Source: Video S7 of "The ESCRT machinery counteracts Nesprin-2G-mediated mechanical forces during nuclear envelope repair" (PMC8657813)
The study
The authors film human HT1080 cells whose nuclear envelope can rupture transiently during interphase, and test what the ESCRT-associated protein BROX does at the envelope.

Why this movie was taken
It follows ubiquitin in live cells. The cells stably express GFP-SOUBA (green), a sensor made from the ubiquitin-binding SOUBA domain of UBAP1, and mCherry-NLS (red), which is held in the nucleus while the envelope is intact and enters the cytoplasm when it ruptures. DNA is stained with Hoechst (blue). The cells are most likely treated with siRNA against UFD1, a p97 cofactor needed for ER-associated degradation, so that short-lived ubiquitinated proteins persist; the frames do not print the treatment. Single panel, spinning disk confocal, 60x. The methods give one image every 5 min for up to 16 h for this type of imaging, but no clock is visible in the two frames checked. Scale bar 10 µm.

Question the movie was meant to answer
How do the distribution of the ubiquitin sensor, the shape of the nucleus and the location of mCherry-NLS behave over time, and are they related?

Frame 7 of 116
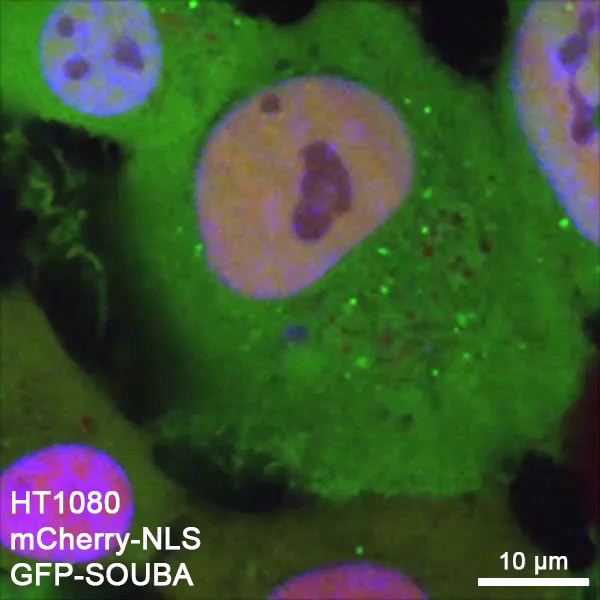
These human fibrosarcoma cells keep nucleus and cytoplasm apart with a double membrane braced by the lamina, and nuclear pores import NLS-bearing proteins continuously. Actomyosin pulling and squeezing on the nucleus can burst this envelope in interphase; in other work, ESCRT machinery helps reseal it, after which import refills the nucleus. The movie asks whether ubiquitin gathers at the envelope around such events, with UFD1 depletion probably preserving ubiquitinated proteins that p97 would otherwise help send to degradation.

At present the central cell's envelope appears intact: mCherry-NLS fills the nucleoplasm outside the nucleoli, with little in the cytoplasm. Its nucleus is smooth and rounded, flatter on one side, with no bleb of escaping chromatin. GFP-SOUBA is spread through cytoplasm and nucleoplasm and forms no patch on the nuclear rim. Its bright puncta cluster beside the flatter face, probably endosomes or other ubiquitin-rich bodies near the centrosome. A small Hoechst-positive body just outside the nucleus, without obvious mCherry-NLS, may be a micronucleus with a leaky envelope.

The neighbours at the lower edge carry some mCherry in the cytoplasm despite strongly labelled nuclei, which could mean an earlier rupture or simply high expression; one frame cannot decide.

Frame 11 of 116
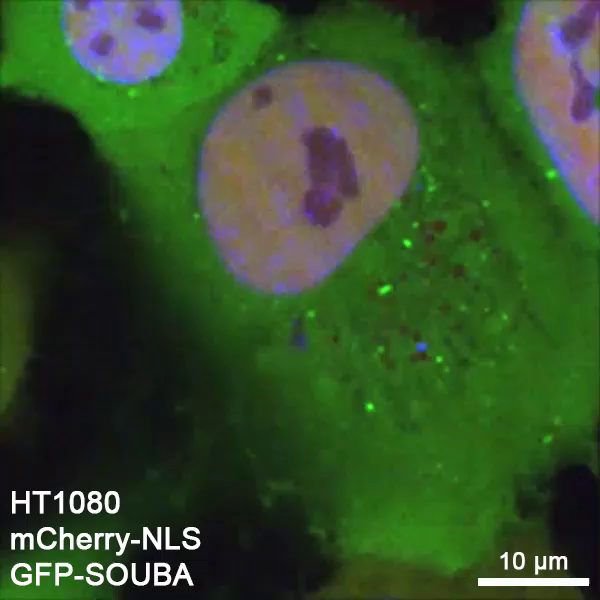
The central cell's nuclear envelope still holds across this interval, about 20 min if frames are 5 min apart. mCherry-NLS stays in the nucleoplasm, the nucleus keeps its smooth outline and one flatter face, and GFP-SOUBA builds no patch on the rim. The SOUBA puncta keep rearranging beside that flatter face, which fits mobile endosomes better than a fixed site of envelope damage.

A small, strongly SOUBA-expressing neighbour on the opposite flank behaves differently. From frame 8 a few bright SOUBA spots sit on or just beside its nuclear edge, which looked bare at frame 7. They may be docked puncta or the first envelope foci; its mCherry-NLS stays nuclear.

The lower-left neighbour withdraws abruptly, its nucleus leaving the field within one frame while a rounded, bleb-like protrusion appears at its edge. This probably reflects contractile detachment, though rounding is possible. The central cell's ruffling margin beside it thins while the cell extends downward, yet no rupture follows.

The extranuclear Hoechst body persists and carries some mCherry at times, so my leaky-micronucleus reading is weaker. A second Hoechst spot among the puncta makes Hoechst-containing lysosomes another possibility.

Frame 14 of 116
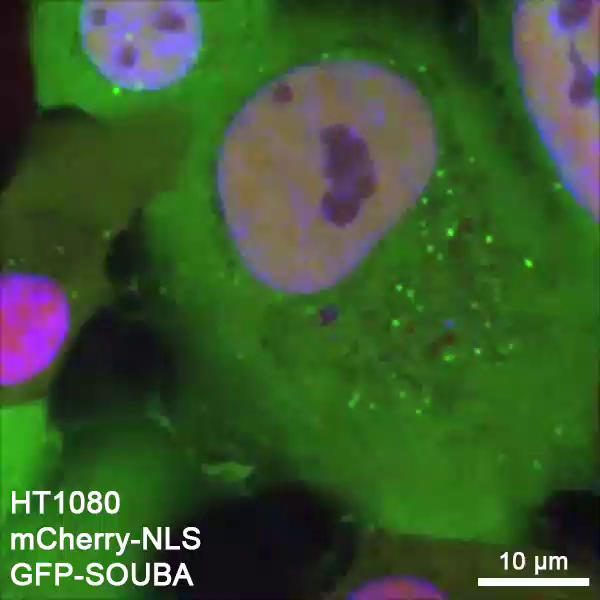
The neighbours are migrating through the culture while the central cell's envelope stays sealed. A cell expressing strong mCherry-NLS and little GFP-SOUBA crawls in from the left, its ragged leading edge reaching the central cell's flank. Its nucleus follows in steps of several micrometres per frame, probably moved by actomyosin and its links to the cytoskeleton.

The central nucleus shifts nearly 2 µm away from that flank, but it was already moving before contact, so the newcomer need not be pushing it. The nucleus on the far side hardly moves, which argues against stage drift. The central nucleus keeps its outline, its mCherry-NLS and a SOUBA-free rim.

The small neighbour is beginning to look different: bright SOUBA spots sit on the lower edge of its nucleus in every frame, and one lies over the nucleus beside a nucleolus by frame 13. Their recurrence on the same side favours envelope foci over passing puncta, with no escape of mCherry-NLS.

The newcomer also has cytoplasmic mCherry beside a very bright nucleus, with no visible clearing. High expression now seems likelier than rupture in such cells, though 15 min cannot settle it.

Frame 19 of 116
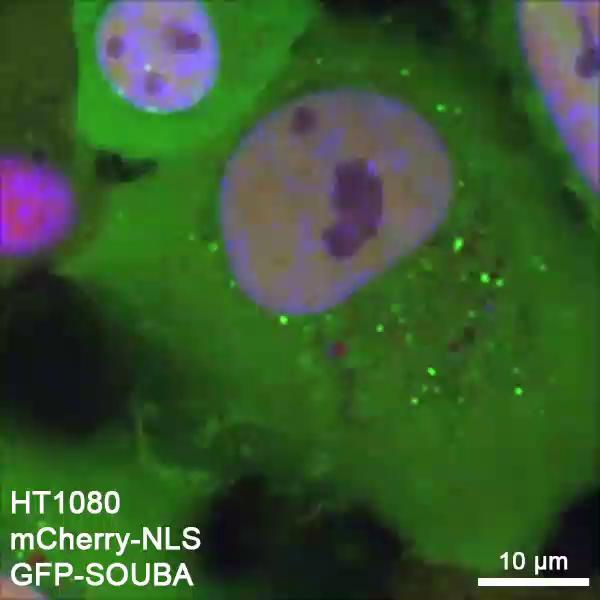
The small neighbour's nucleus now carries SOUBA as a row of fine foci along its lower rim, so ubiquitin is probably gathering at that envelope while mCherry-NLS stays inside. The foci recur on the same side through the interval, which passing endosomes would not do.

The newcomer's nucleus advances about 8 µm in one frame, mostly along the central cell's flank toward the small neighbour, stays within about 4 µm for three frames, then backs sideways about 2 µm. Its front retracts almost to the nucleus and the central cell's flank spreads into the space. This resembles contact inhibition of locomotion, though that is a guess.

The central nucleus moves another 2–3 µm and turns by roughly 10°, nucleoli and flatter face together, which suggests rotation of the whole nucleus, probably driven by the cytoskeleton. Its envelope holds: mCherry-NLS stays inside and no bleb forms. Single SOUBA puncta lie close to it, but they look like the mobile cytoplasmic ones.

The newcomer's cytoplasmic mCherry persists without visible clearing, again favouring high expression. The extranuclear body now shows adjacent Hoechst and mCherry spots, which fits lysosomes better than a micronucleus, unless it moved between exposures.

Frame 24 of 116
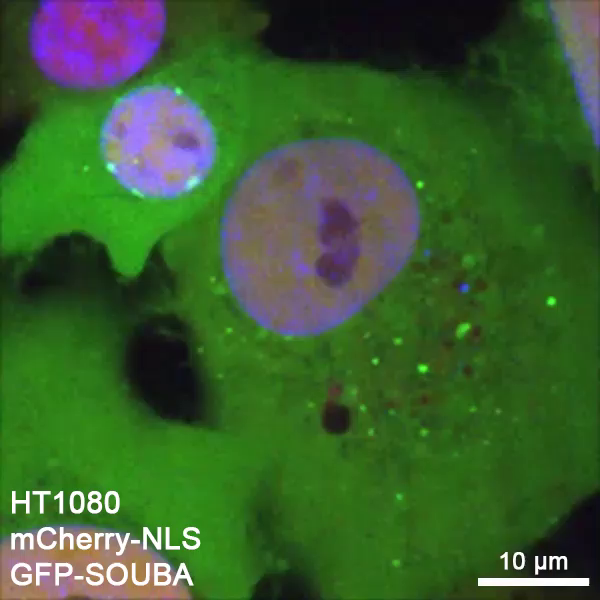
The small, strongly SOUBA-expressing neighbour concentrates more ubiquitin at its nuclear envelope. The fine foci already lining its lower rim brighten into several discrete patches and then keep similar positions while the nucleus travels about 8 µm, so they are probably attached to the envelope. Its mCherry-NLS shows no clear escape and its nucleus stays smooth, so no rupture is visible here. An earlier one remains possible, as does ubiquitinated membrane protein accumulating if UFD1 is depleted. Some brightening could come from a focus change.

The newcomer did not retreat for good: its nucleus travels about 15 µm past the central cell's flank and comes to lie directly against the small nucleus, which could press on it, though neither nucleus visibly leaks.

The central cell abruptly withdraws its flank beside the small neighbour, which then sends ragged protrusions toward the vacated space. The central nucleus shifts about 3 µm, rounds up and narrows from about 20 to 18 µm in mean diameter, perhaps growing taller as spreading tension relaxes. It keeps its mCherry-NLS and a patch-free rim. A vacuole excluding both proteins appears in its cytoplasm and persists, perhaps a macropinosome.

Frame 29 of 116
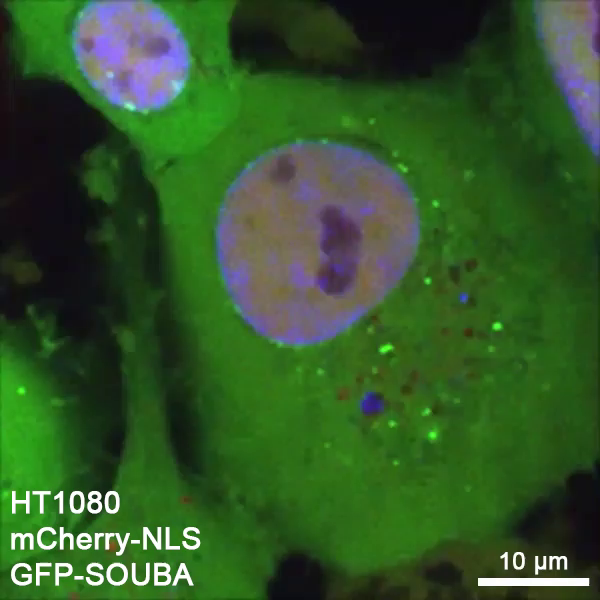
The small neighbour carries its ubiquitin-rich envelope patches along as it migrates away, which strengthens the case that they are attached to the envelope. Its nucleus travels about 8 µm while SOUBA foci stay on the rim, mostly on the trailing side, varying in brightness. mCherry-NLS remains nuclear, so their persistence needs no ongoing rupture. The cell extends a tongue into the gap, then abruptly withdraws it, as the lower-left neighbour thins to a strand and largely retracts, probably by contractile detachment.

The central cell now shows a few faint SOUBA specks along its nuclear rim, late in the interval. They may be early envelope foci, but passing puncta or a focus change could also produce them. Its nucleus stays smooth and sealed.

The vacuole drifts about 3.5 µm toward the puncta, shrinks slightly and gains Hoechst signal from about midway. This fits a macropinosome maturing, probably by fusing with Hoechst-containing lysosomes, though I cannot see a fusion.

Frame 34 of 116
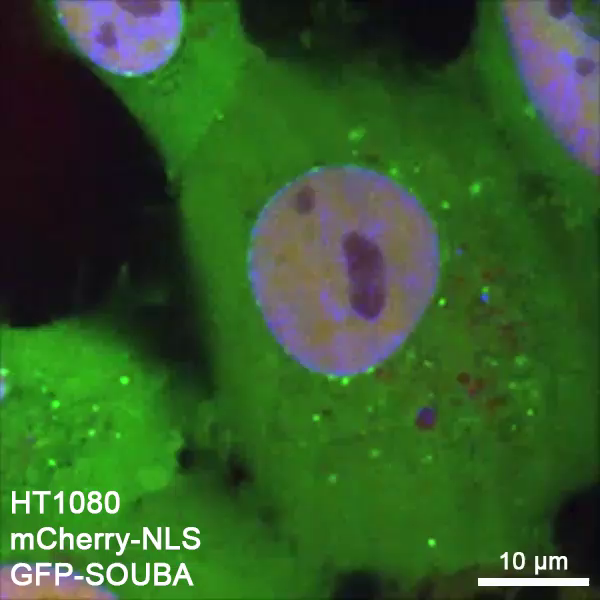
The central cell is probably starting to collect ubiquitin at its nuclear envelope, without visible rupture. Faint SOUBA specks remain along the rim and become more widespread, while the nucleus travels about 3.5 µm. Specks on its upper and lower rim recur from frame to frame and sweep round it in the same direction, as marks fixed to a turning envelope would, which favours envelope foci over passing puncta. mCherry-NLS stays nuclear and no bleb forms. The nucleoli turn the same way by only about 5–10° while the flatter face rounds out, so the nucleus is probably both rotating slightly and being reshaped, perhaps under changed cytoskeletal load.

The small neighbour still carries envelope foci, though some look dimmer as its nucleus leaves the field. The right-hand neighbour, whose nucleus holds about as much SOUBA as the central one, shows no such beads on the part of its rim in view, so the foci are not simply what the sensor does in every cell.

A strongly SOUBA-expressing cell advances on the left, throwing out ruffles; its nucleus enters, then nearly leaves again as its edge smooths.

The Hoechst-filled vacuole now shows mCherry but little GFP. mCherry withstands acid and proteolysis well [PMC3931630], so this supports lysosomal maturation.

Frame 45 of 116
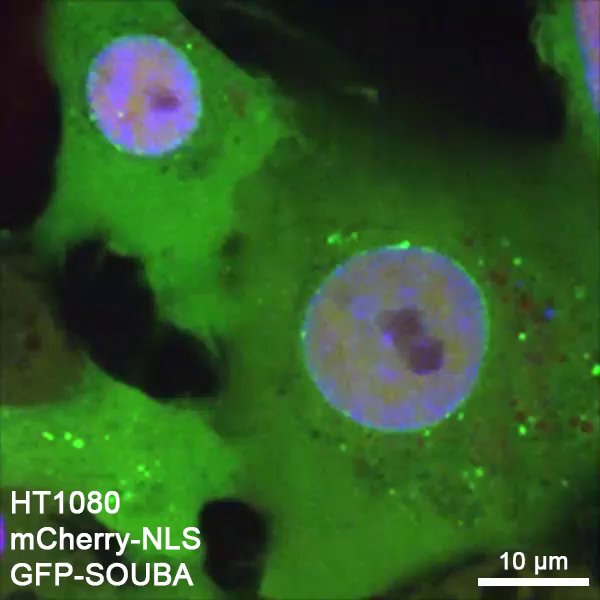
The small neighbour reverses and crawls back, bringing its ubiquitin-studded envelope into view. Many SOUBA foci line a smooth nucleus that still retains mCherry-NLS, so its envelope accumulation has persisted without visible rupture. Its broad protrusion takes over space beside the central cell, whose flank has withdrawn.

The central nucleus now clearly gathers ubiquitin. Its rim signal roughly doubles above the cytoplasm, with distinct foci from about frame 36, and a brighter patch appears on its upper face. The foci and the long axis of the large nucleolus turn together by about 25°, which shows the foci are fixed to the envelope; a few cytoplasmic puncta lie beside them. The nucleus stays roughly in place at first, then moves about 7 µm away from the small neighbour's side over the last 20 min, if frames are 5 min apart, and becomes nearly circular. Its small nucleolus vanishes and the large one looks two-lobed, so the nucleus has probably also tilted or shifted through the focal plane. mCherry-NLS looks slightly duller, by less than a tenth, but I see no bleb or clear cytoplasmic rise to indicate rupture.

The strongly SOUBA-expressing left neighbour extends a pointed protrusion, withdraws it, then spreads again.

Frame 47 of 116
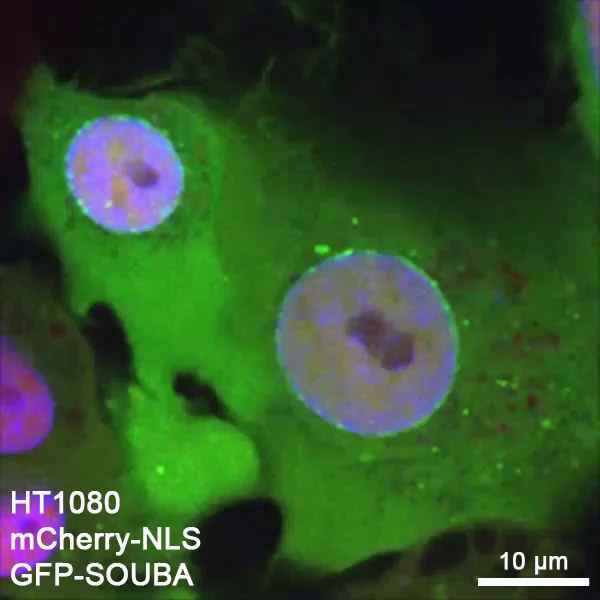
The small neighbour pulls its rear off the substrate and crawls toward the lower gap, carrying its ubiquitin-loaded envelope with it. Between frames 45 and 46 its trailing edge snaps back, leaving ragged strands that are probably retraction fibres. Its nucleus advances about 7 µm in two similar steps while its front nearly closes the gap. SOUBA foci still stud a smooth rim and mCherry-NLS stays nuclear, so even this rapid transport causes no visible rupture.

The central nucleus moves back about 2.5 µm. Its brighter SOUBA patch persists on the same face in all three frames, lengthening as it dims. The rim foci and the two-lobed nucleolus turn together by roughly 15°, again as expected of foci attached to the envelope. mCherry-NLS shows no further obvious dulling or cytoplasmic rise.

The strongly SOUBA-expressing left neighbour shrinks to a rounded lobe and shows fewer puncta, as a cell with strong mCherry-NLS moves in, perhaps partly over it.

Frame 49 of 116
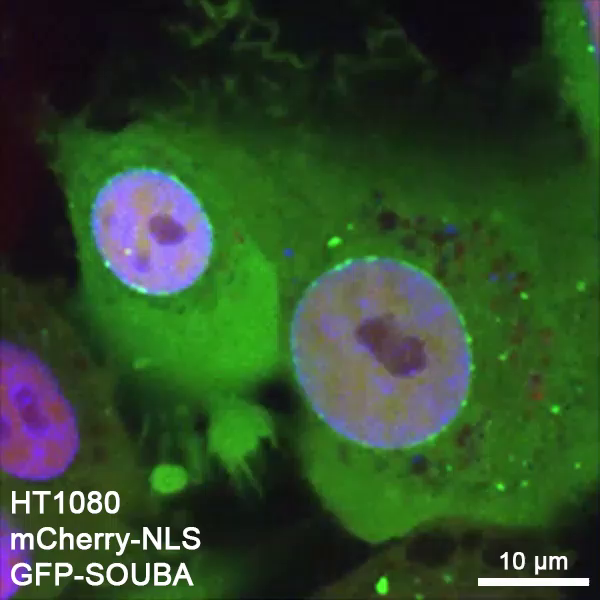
The small neighbour keeps hauling its nucleus toward the lower gap while its front loses its hold there. The nucleus moves about 3 µm per frame and becomes slightly oval. The front first stays tethered by taut strands to the bright lobe below it, then ends in a blunt edge. The lobe breaks up into a spiky remnant and a 3–4 µm round body, probably through contractile retraction that leaves fibres and perhaps a shed fragment. Those strands make the lobe's owner uncertain; I had assigned it to the left neighbour, but part of it may belong to this cell.

The small nucleus keeps its SOUBA foci and mCherry-NLS despite this pulling. The central nucleus moves almost 2 µm, and its SOUBA patch persists on the same face as separate foci, with more specks elsewhere on the rim. This strengthens the case for envelope accumulation without visible rupture. More mCherry- and Hoechst-positive vesicles appear around it, probably lysosomes, though a focus change could reveal them.

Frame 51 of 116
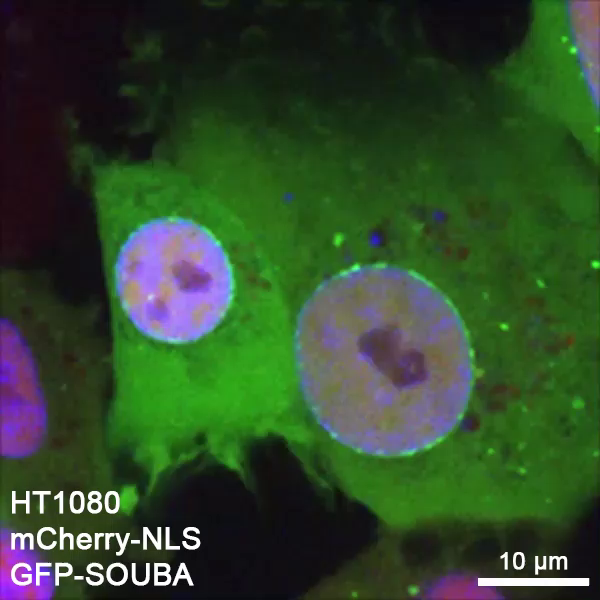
The small neighbour re-anchors its front and keeps carrying its nucleus forward. The bright lobe shrinks to tapering strands, then the front broadens downward between several spikes with scalloped edges, as expected of contractile membrane held at separate adhesions. A bright tip remains beyond one strand, so my shed-fragment reading of the round body is weaker. The nucleus follows by about 5 µm and becomes slightly rounder.

Its envelope retains SOUBA and its nucleus keeps mCherry-NLS. The bright trailing-side label has become finer and more evenly spread although the nucleoli barely turn, so the foci may be remodelling, or a slight focus change may reveal others. One SOUBA spot beside the smaller nucleolus travels with the nucleus, either a nuclear ubiquitin body or an envelope infolding.

The central nucleus moves under 1 µm. Its patch persists beside more widespread rim foci, especially below, while its smooth outline and retained mCherry-NLS still show accumulation without detectable rupture.

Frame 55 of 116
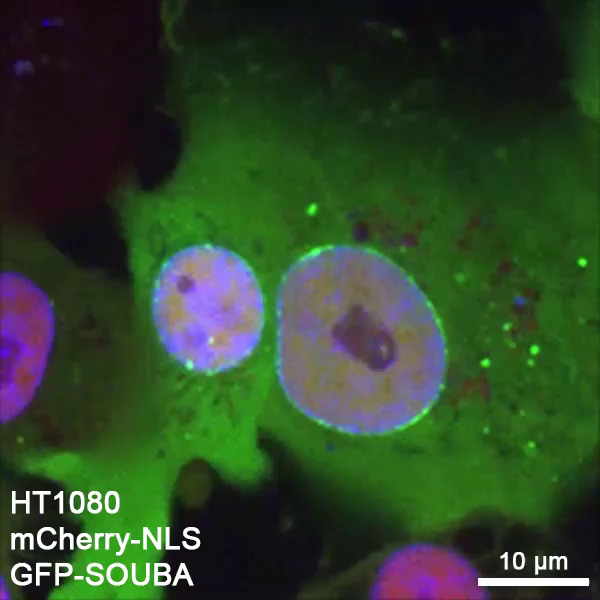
The two ubiquitin-loaded nuclei are brought against each other and change shape without a visible leak. The small nucleus nearly stalls while the central one slides about 3 µm toward it. Then, in one frame, the small nucleus moves over 3 µm toward the central nucleus, which backs off about 2 µm and flattens on its facing side. Barely 1 µm of cytoplasm separates them, so one is probably pushing the other through their membranes, although cytoskeletal pulling could also contribute. Both keep mCherry-NLS and form no bleb.

The central rim keeps its SOUBA patch among widespread foci. The small rim has fewer obvious foci, mainly trailing ones, while its large nucleolus fades. The central nucleoli change little, so this nucleus has probably tilted rather than lost its ubiquitin.

The small cell's front fills between its spikes and pours toward the lower left, joining the bright lobe. This favours the lobe belonging to it. The left neighbour may now overlap the connection, which dims.

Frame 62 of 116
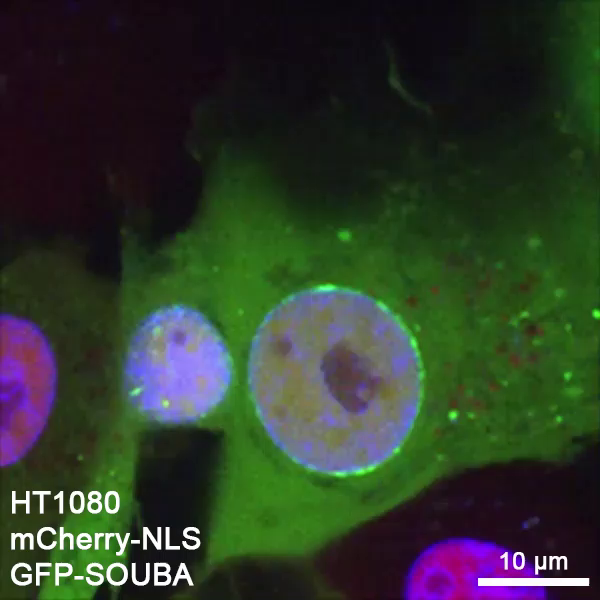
The small nucleus presses into the central one, then separates, and neither envelope visibly leaks. In one frame it moves about 4 µm sideways and toward the gap, and the facing side of the central nucleus becomes concave. The dent lasts into the next frame, then recoils to a convex face as the small nucleus backs away. This strengthens the pushing interpretation and suggests elastic resistance from lamina and chromatin. Both nuclei keep mCherry-NLS and form no bleb.

The central rim keeps widespread SOUBA foci, brightest in patches at top and bottom, so this deformation is tolerated by an envelope already rich in ubiquitin. Its small nucleolus reappears, confirming that the nucleus tilts or shifts in focus.

The small cell's protrusion toward the lower left narrows sharply in the last frame. Its nucleus then shows foci across its face and loses its larger nucleoli, as expected of a section near its surface, perhaps because contraction lifts it. Its sparser rim therefore need not mean ubiquitin was lost. The central cell spreads into the gap as its upper sheet withdraws.

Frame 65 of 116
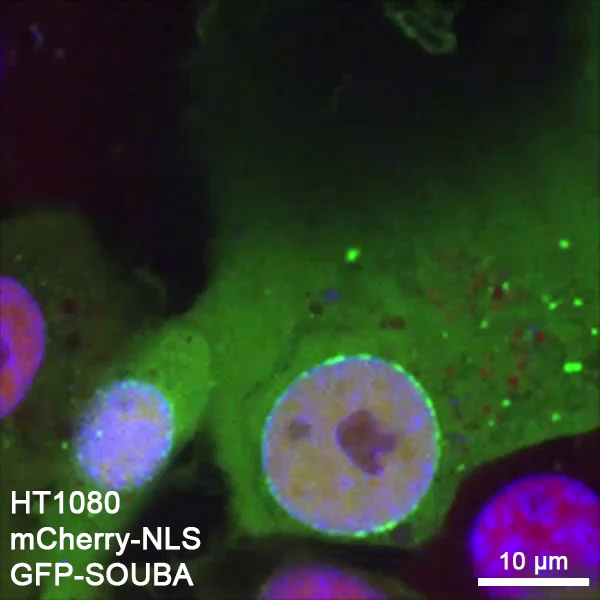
The central cell hauls its ubiquitin-decorated nucleus toward its lower margin faster with each frame, by about 1, 2 and 4 µm, without visible rupture. A large cytoplasmic SOUBA punctum above it moves only about 2 µm overall and the left neighbour's nucleus moves the opposite way, so this is nuclear transport rather than drift, probably by actomyosin or microtubule motors. The rim keeps its upper and lower SOUBA patches and looks more evenly beaded, while the outline becomes nearly circular and mCherry-NLS stays inside. More foci may have formed, or a slightly different section exposes them.

The small cell moves away: its nucleus steps about 3 µm sideways, pauses, then shifts about 5 µm toward the lower left, as its trailing cytoplasm becomes a smooth, rounded lobe, consistent with rear contraction. SOUBA foci still cross its face and its mCherry-NLS is not visibly lost. One edge is blurred, so the nucleus may be riding partly over the left neighbour, and I cannot count its foci reliably.

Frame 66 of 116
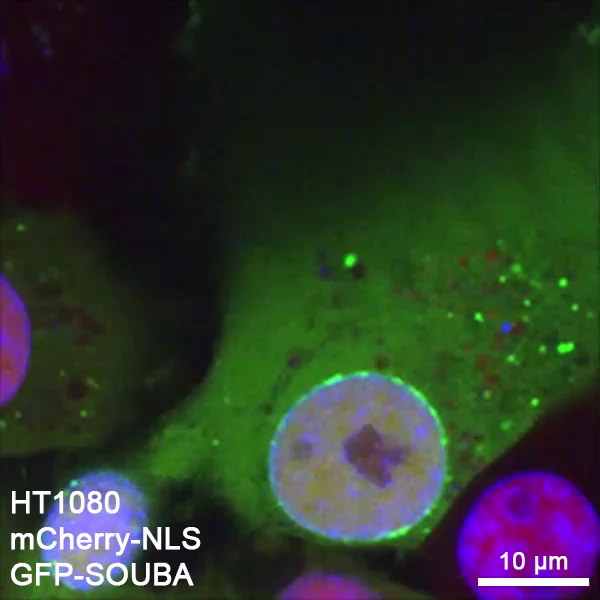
The small cell breaks its hold between its neighbours and moves forward as a unit. Its nucleus travels about 9 µm in one frame, the largest single step so far, and its smooth trailing lobe follows, leaving a ragged, granular rear beside the central cell's flank. This is probably a rear-adhesion release driven by actomyosin contraction. The left neighbour's lower margin now lies clear of this nucleus, so any overlap has largely ended. The small nucleus shows mainly one bright SOUBA focus and a faint rim, but its edge remains blurred, so lost foci cannot be inferred. Its outline stays smooth and mCherry-NLS remains nuclear despite the rapid transport.

The central nucleus slows from about 4 to just over 1 µm per frame and flattens slightly along its direction of travel, perhaps meeting resistance at the cell margin. The lower-right neighbour's nucleus moves nearly 2 µm toward it, narrowing the gap. The SOUBA-rich rim persists, brightest at the top and lower right, with no bleb or mCherry escape.

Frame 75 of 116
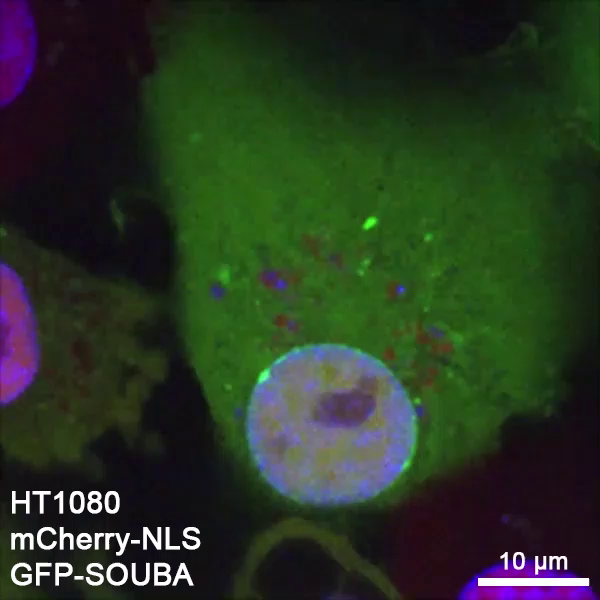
The central cell is probably repolarising away from its lower margin, and its ubiquitin-rich envelope turns with the nucleus without visible rupture. The cell loses its link to the small neighbour, which leaves the field, and broadens upward into a fan with the nucleus at its rear. Lysosome-like Hoechst and mCherry vesicles gather ahead of the nucleus, as expected near the centrosome of a migrating cell.

The lower-right neighbour's nucleus first advances 5–6 µm, almost touching. The central nucleus stops descending, backs off over 2 µm and becomes oval with a flattened lower face, its mean diameter falling from about 16 to 15 µm as its Hoechst brightens slightly; compression or a change in its height could do this. It rounds again after that neighbour withdraws, and the cell spreads into the space.

The line joining the nucleoli and the SOUBA pattern on the rim both turn by about 35°, mostly within the first 20 min, strong support for envelope attachment. mCherry-NLS stays nuclear and no bleb forms. The rim ends thinner and cytoplasmic puncta fewer; clearance or a focus change could explain this.

